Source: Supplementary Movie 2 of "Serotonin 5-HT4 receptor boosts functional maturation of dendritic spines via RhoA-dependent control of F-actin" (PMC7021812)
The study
The authors examine what the serotonin receptor 5-HT4R does to the small GTPase RhoA, the actin cytoskeleton and cell shape, in cultured mouse N1E-115 neuroblastoma cells and in hippocampal neurons.

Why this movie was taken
It is a close view of one protrusion (the authors call it a filopodium) of an N1E-115 cell expressing 5-HT4R together with the FRET biosensor Raichu-RhoA. Each frame is a confocal ratio image: colour shows the YPet/mTurquoise (acceptor/donor) ratio, and a higher ratio means more active RhoA. No colour key is printed in the frames. 5-HT (serotonin, 10 µM in the methods) is added to the bath during the movie; a red spot at top right marks its presence. The white outline is not explained. Single panel, 10 frames; the methods give one image every 2.5 min. The movie legend says 5 min of baseline then 15 min with 5-HT, but the methods say 7.5 min of baseline, so exact frame times are unsure. No scale bar is printed.

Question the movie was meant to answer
Does RhoA activity or the shape of the protrusion change after 5-HT is added, and if so, when and where?

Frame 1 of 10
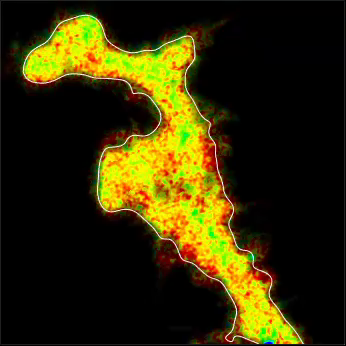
This protrusion of an N1E-115 neuroblastoma cell carries the serotonin receptor 5-HT4R in its membrane and RhoA signalling machinery beneath. RhoA is a switch: exchange factors (GEFs) load it with GTP, and GAPs turn it off. Active RhoA works through ROCK to raise myosin II contractility and stabilise actin filaments, and through formins to build new ones, so it can shape or retract a process. From other work, 5-HT4R couples to Gs, which raises cAMP, and to G13, which can recruit RhoGEFs. The experiment asks whether serotonin drives that second route here. Raichu-RhoA folds and increases FRET when its RhoA module binds GTP, so it reports the local balance of GEF and GAP activity.

The cell is still at baseline, with no serotonin marker showing. The process is broad and branched, with a stalk that widens into a side lobe and then bends into a blunt, bilobed end. A wider view of the same cell in this study shows it is the far part of a thick, neurite-like process from the cell body. True filopodia are more likely the dim, thin extensions fringing the stalk and the short side branch at the bend. The keys on the study's companion movies run to warm tones for a higher ratio, so RhoA activity here is mottled and in the upper-middle of the scale, with no clear base-to-tip gradient. That leaves limited room to display a rise. The fine speckle is probably largely pixel noise, and ratios in the faint fringe are unreliable because little sensor lies there.

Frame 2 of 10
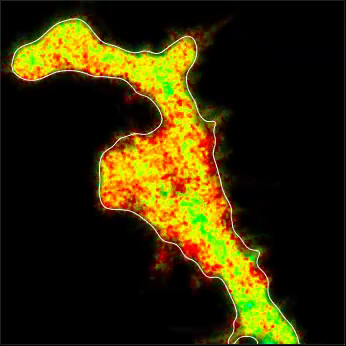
The protrusion is remodelling before any serotonin arrives: its far end has pushed outward by roughly a quarter of its own width, while the hump behind it has flattened, turning the bilobed end into a smoother, tapering one. Actin polymerisation at the leading edge is probably pushing the membrane forward as cytoplasm and membrane shift from the hump, though a slight swing of the whole arm could contribute. The stalk and side lobe have barely moved, so the movement is local. This sets a level of spontaneous motion that any serotonin response must exceed.

RhoA activity looks slightly higher in the side lobe, in the neck and along the stalk's flanks, and lower at the stalk's base, while the average for the whole protrusion is almost unchanged. These local changes are small enough to be baseline fluctuation, and weak signal at the thin margins could bias the ratio there. They set a noise level for the sensor as well as for shape.

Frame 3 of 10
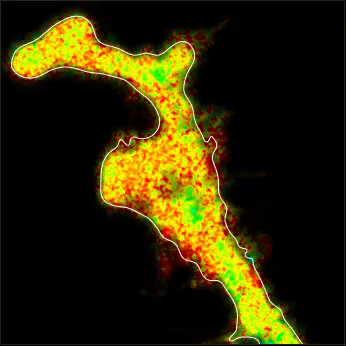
The protrusion stays near its resting state, and no serotonin marker has appeared. The outward push at the far end has stalled: the tip has hardly advanced, while the hump behind it has partly re-formed and the end is club-shaped again. The earlier flattening was therefore probably part of a reversible fluctuation, with cortical actin assembly and myosin tension trading off, rather than the start of steady growth. The short side branch near the bend has drawn back slightly, and the side lobe keeps its shape apart from small shifts at its edge.

RhoA activity shows no net rise. The patches of apparently higher ratio along the stalk's flank beside the side lobe have weakened, supporting the view that they were fluctuation or thin-edge bias. Lower-ratio patches persist at the branch point and along the stalk's axis, hinting at stable local differences in GEF and GAP balance, though thickness or uneven sensor signal could contribute.

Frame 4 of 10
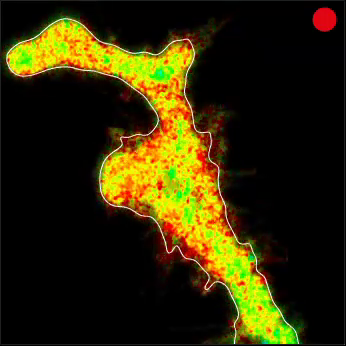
Serotonin is now in the bath, but the protrusion shows no broad RhoA response yet. From other work, receptors engage G proteins within seconds, but G13 must still recruit a RhoGEF and load enough RhoA with GTP to shift the sensor, and ROCK-driven shape change usually follows later. In NG108-15 growth cones given another repellent, semaphorin-3A, RhoA rose within 30 s and retraction began after 100–120 s [PMC4549648]. How long the cell had been exposed when this image was taken is unknown, so a flat result says little about the receptor.

RhoA activity appears slightly lower along the stalk's core, at the branch point and near the tip, and higher along the stalk's flanks and in the neck. This could be early activation at the membrane, where the receptor sits, but similar flank patches came and went at baseline and thin-edge bias remains possible. The far end has edged outward again, by less than in the first baseline interval, as its hump shifted tipward. That is probably continued spontaneous remodelling, and there is no sign of retraction.

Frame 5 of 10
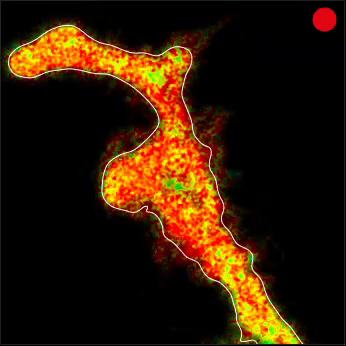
RhoA has probably now switched on through most of the protrusion: Raichu-RhoA rises along the far arm, bend, neck, side lobe and stalk within one interval of the serotonin marker appearing. This exceeds the baseline flicker and includes the thick core, so thin-edge bias cannot explain it. In the wider view of the same cell, a separate process rises in step while the cell body does not, so neither a local focus change here nor a uniform shift of the whole image is a good explanation. The rise fits 5-HT4R engaging G13 and a RhoGEF loading RhoA with GTP faster than GAPs clear it, though the movie shows neither step.

The response is uneven. RhoA activity is now highest in the neck and along the stalk's flank below the side lobe, but the bend, far arm and stalk base, which started lower, gain as much or more. Small low-ratio patches persist at the bend and at the lobe's junction with the stalk.

Shape changes only modestly. The far arm's hump has lowered and thinned slightly, the short side branch has drawn back, and the tip has barely retreated. Early ROCK–myosin contraction is possible, but these movements remain within the earlier spontaneous range.

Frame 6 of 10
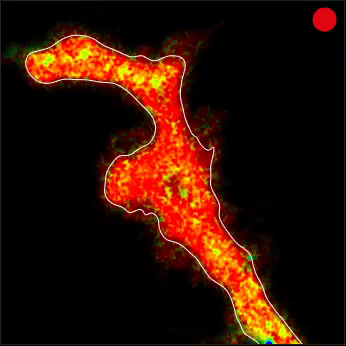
The protrusion has begun to retract, one interval after RhoA switched on. Its tip has pulled back by roughly 40–50% of the arm's width, more than any earlier movement, while the bend has sunk toward the side lobe, shortening both arm and neck. The side lobe and lower stalk barely move, so this is not whole-cell drift. The arm keeps its width, suggesting that cytoplasm drains toward the stalk. Active RhoA probably works through ROCK to raise myosin II tension until it overcomes tip adhesion and actin-driven outgrowth; the movie shows the order but not these steps. Faint material beyond the tip could be membrane still attached to the substrate.

RhoA activity has climbed again, most evenly in the neck, side lobe and upper stalk. In the neck and side lobe a third or more of the area now sits at the top of the display scale, so the true rise there may be larger than it looks. The branch-point patch has shrunk, while the distal arm and stalk base remain more mottled. A sustained second rise makes a transient focus shift less likely.

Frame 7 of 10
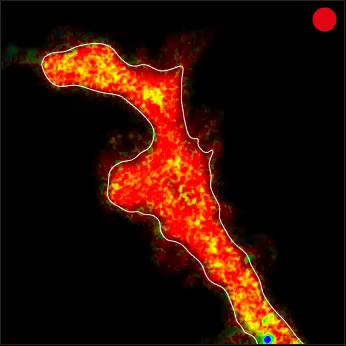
The protrusion keeps retracting at about the same pace. Its tip has withdrawn by roughly another 40% of the arm's width, and the bend has sunk further toward the side lobe. A second step in the same direction makes a reversible baseline fluctuation unlikely. The hump stays rounded as it moves back, so the shortening arm is not thinning, which suggests its contents are being drawn toward the stalk. The side lobe's free edge has also pulled in slightly, while the stalk largely holds its position. A faint strand now spans the space the tip vacated, supporting membrane left attached as a retraction fibre.

RhoA activity stays high, with only slight further gain. The neck and side lobe read highest, and the lowest patches in the distal arm and at the branch point have faded. This may be a plateau, but about half of the neck and two-fifths of the side lobe are at the top of the display scale, so a further rise there would not show. The distal arm and stalk base, which still have room on the scale, hold steady, so levelling off is better supported there. Continued retraction at steady RhoA activity would fit ROCK–myosin tension being maintained rather than needing a new burst.

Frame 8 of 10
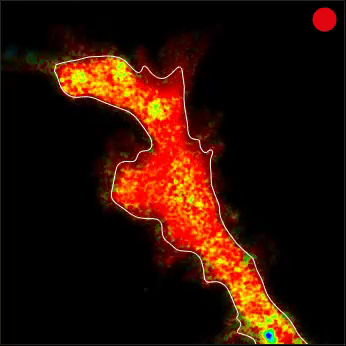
The protrusion is still retracting, at a similar or slightly slower pace: its tip has withdrawn by roughly another third of the arm's width, and the arm has sunk toward the side lobe, whose free edge has also drawn in a little. The arm keeps its thickness as it shortens. Along the bend's outer edge the membrane now forms concave arcs between small cusps. This scalloping suggests cortical tension pulling the edge inward between points still held by adhesions. The stalk's lower flank is also scalloped, but it carried cusps before retraction began, so it is weaker evidence. The faint strand remains beyond the tip, and a dim fan of material stays outside the bend where the cell body of the process has pulled away.

RhoA activity stays highest in the neck, where most of the signal is at or near the top of the scale. It dips in patches of the distal arm and, more slightly, in the side lobe and stalk, by amounts close to the earlier flicker. GAPs may be regaining ground there, or out-of-focus signal may be lowering the ratio as material bunches up in the arm. The low-ratio patch near the bend has moved inward with the arm, as if carried by the retracting cytoplasm.

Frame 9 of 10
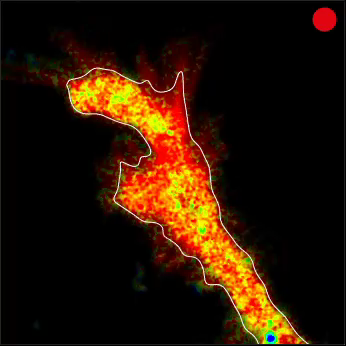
RhoA activity is probably beginning to decline while the protrusion is still contracting. Raichu-RhoA falls across the distal arm, side lobe and upper stalk, staying high mainly in the neck and the adjoining spike. The fall now reaches regions that are not shortening, so the bunching of material I suggested in the arm cannot be the whole cause. GAPs may be outpacing GEFs, perhaps as the receptor desensitises. Bleaching or focus drift could contribute, but steady bleaching should also have lowered the ratio during baseline, when it stayed flat.

The tip withdraws by nearly another half of the arm's width, and the arm sinks closer to the side lobe. Myosin tension probably outlasts the peak of RhoA activity, because phosphorylated myosin and assembled actin bundles take time to turn over. At the bend, the concave edge deepens while its outer cusp hardly moves, narrowing into a spike. This strengthens the case for a persistent adhesion there. The side lobe's corners also sharpen, while small notches along the neck's outer flank smooth out.

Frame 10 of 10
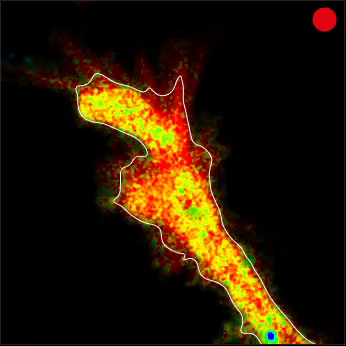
The protrusion is still contracting but slowing as RhoA activity falls further. Its tip withdraws by only about a quarter of the arm's width, and the arm sinks again toward the side lobe. Raichu-RhoA drops in the arm and upper stalk and now in the neck, the last stronghold, although the neck, bend and side lobe remain clearly above baseline. GAPs overtaking GEFs would explain the fall. A second drop does not by itself exclude YPet bleaching, but the flat baseline argues against bleaching at a steady rate. The wider view of the same cell shows the cell body's ratio falling too, below its own baseline, so a cell-wide downward drift may add to the decline seen here.

The arm's thick core pulls away from its outer margin, leaving a dim, thin sheet, while the spike keeps nearly its full reach but fades. Cytoplasm is probably draining from membrane still held by adhesions. The side lobe loses one sharp corner, perhaps as an anchor releases; the neck's new outer bulge lies in faint fringe, so it may not be real outgrowth.

Across the movie, RhoA rises after serotonin, retraction follows, then RhoA partly declines. That order supports RhoA driving retraction but cannot prove it without a receptor or ROCK block.

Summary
In this N1E-115 protrusion, RhoA probably sets the balance between actin-driven extension, adhesion and myosin contraction. Taking 2.5 min per frame from frame 1, RhoA activity is mottled and moderate at baseline (0–5 min), while the tip edges outward and its hump fluctuates reversibly. The serotonin marker appears at about 7.5 min with little change. By about 10 min the Raichu-RhoA ratio has risen through most of the protrusion, and it stays high until roughly 17.5 min. Retraction becomes clear at about 12.5 min. By 22.5 min the tip has withdrawn by about two arm widths and the bend has sunk toward the side lobe, while the lower stalk holds its place. RhoA falls from about 20 min, moving most of the way back to baseline in the arm and upper stalk but staying higher in the neck, bend and side lobe.

From other work, 5-HT4R can engage G13 and a RhoGEF, and active RhoA raises myosin tension through ROCK. The movie shows the order of sensor and shape changes, not those steps. A similar order was seen in NG108-15 growth cones given semaphorin-3A, where RhoA rose within 30 s and retraction began after 100–120 s [PMC4549648].

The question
Yes: both change after serotonin. RhoA activity rises broadly in frame 5, one interval after the marker, and peaks around frames 6–8, most evenly in the neck and side lobe. Shape follows: the far arm retracts from frame 6 to frame 10, well beyond the movements of frames 1–3, and the side lobe draws in slightly.

The movie answers clearly for shape and fairly clearly for RhoA. No key is printed here, but those on the study's companion movies run to warm tones for higher ratio. At the peak, much of the neck and side lobe reaches the top of the display, so the true height and timing of the peak there are hidden. The study's wider movie of the same cell shows two other thick processes rising in RhoA and shortening over the same period, so the response is not confined to this protrusion; the cell body does not rise. It answers only partly as to cause: it is one cell, exact addition time is uncertain, and there is no vehicle, receptor-block or non-binding-sensor control for it. The study's vehicle movie is of neuronal dendrites.

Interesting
1. RhoA is highest in the neck and side lobe, yet the distal arm moves most. Contraction near the base may pull on a weakly attached tip. Confidence is moderate, since thickness affects the ratio. Imaging myosin light chain phosphorylation and cutting the neck cortex with a laser would test it.

2. Contraction continues as RhoA falls (frames 9–10). Phosphorylated myosin and actin bundles may outlast the RhoA signal. Confidence is low to moderate. The flat baseline argues against steady bleaching, but the cell body's ratio also falls, below its own baseline, so a cell-wide drift could exaggerate the decline, and RhoA in the neck is still raised. Co-imaging myosin with RhoA, adding a ROCK inhibitor at the peak, and a sensor mutant that cannot bind RhoA would separate these.

3. The spike at the bend stays almost anchored while the core withdraws, the bend's edge scallops, and a faint strand marks the tip's former path. A dim thread already ran outward from this side branch before serotonin, so the anchor may predate the response. In NG108-15 cells, filopodia that stay attached are drawn out into retraction fibres as the neurite retreats [PMC3705140]. Some adhesions probably survive the tension that frees others. Confidence is fairly high for the anchoring and low for its molecular basis. Live paxillin imaging and patterned substrates would show whether adhesions sit at these points.

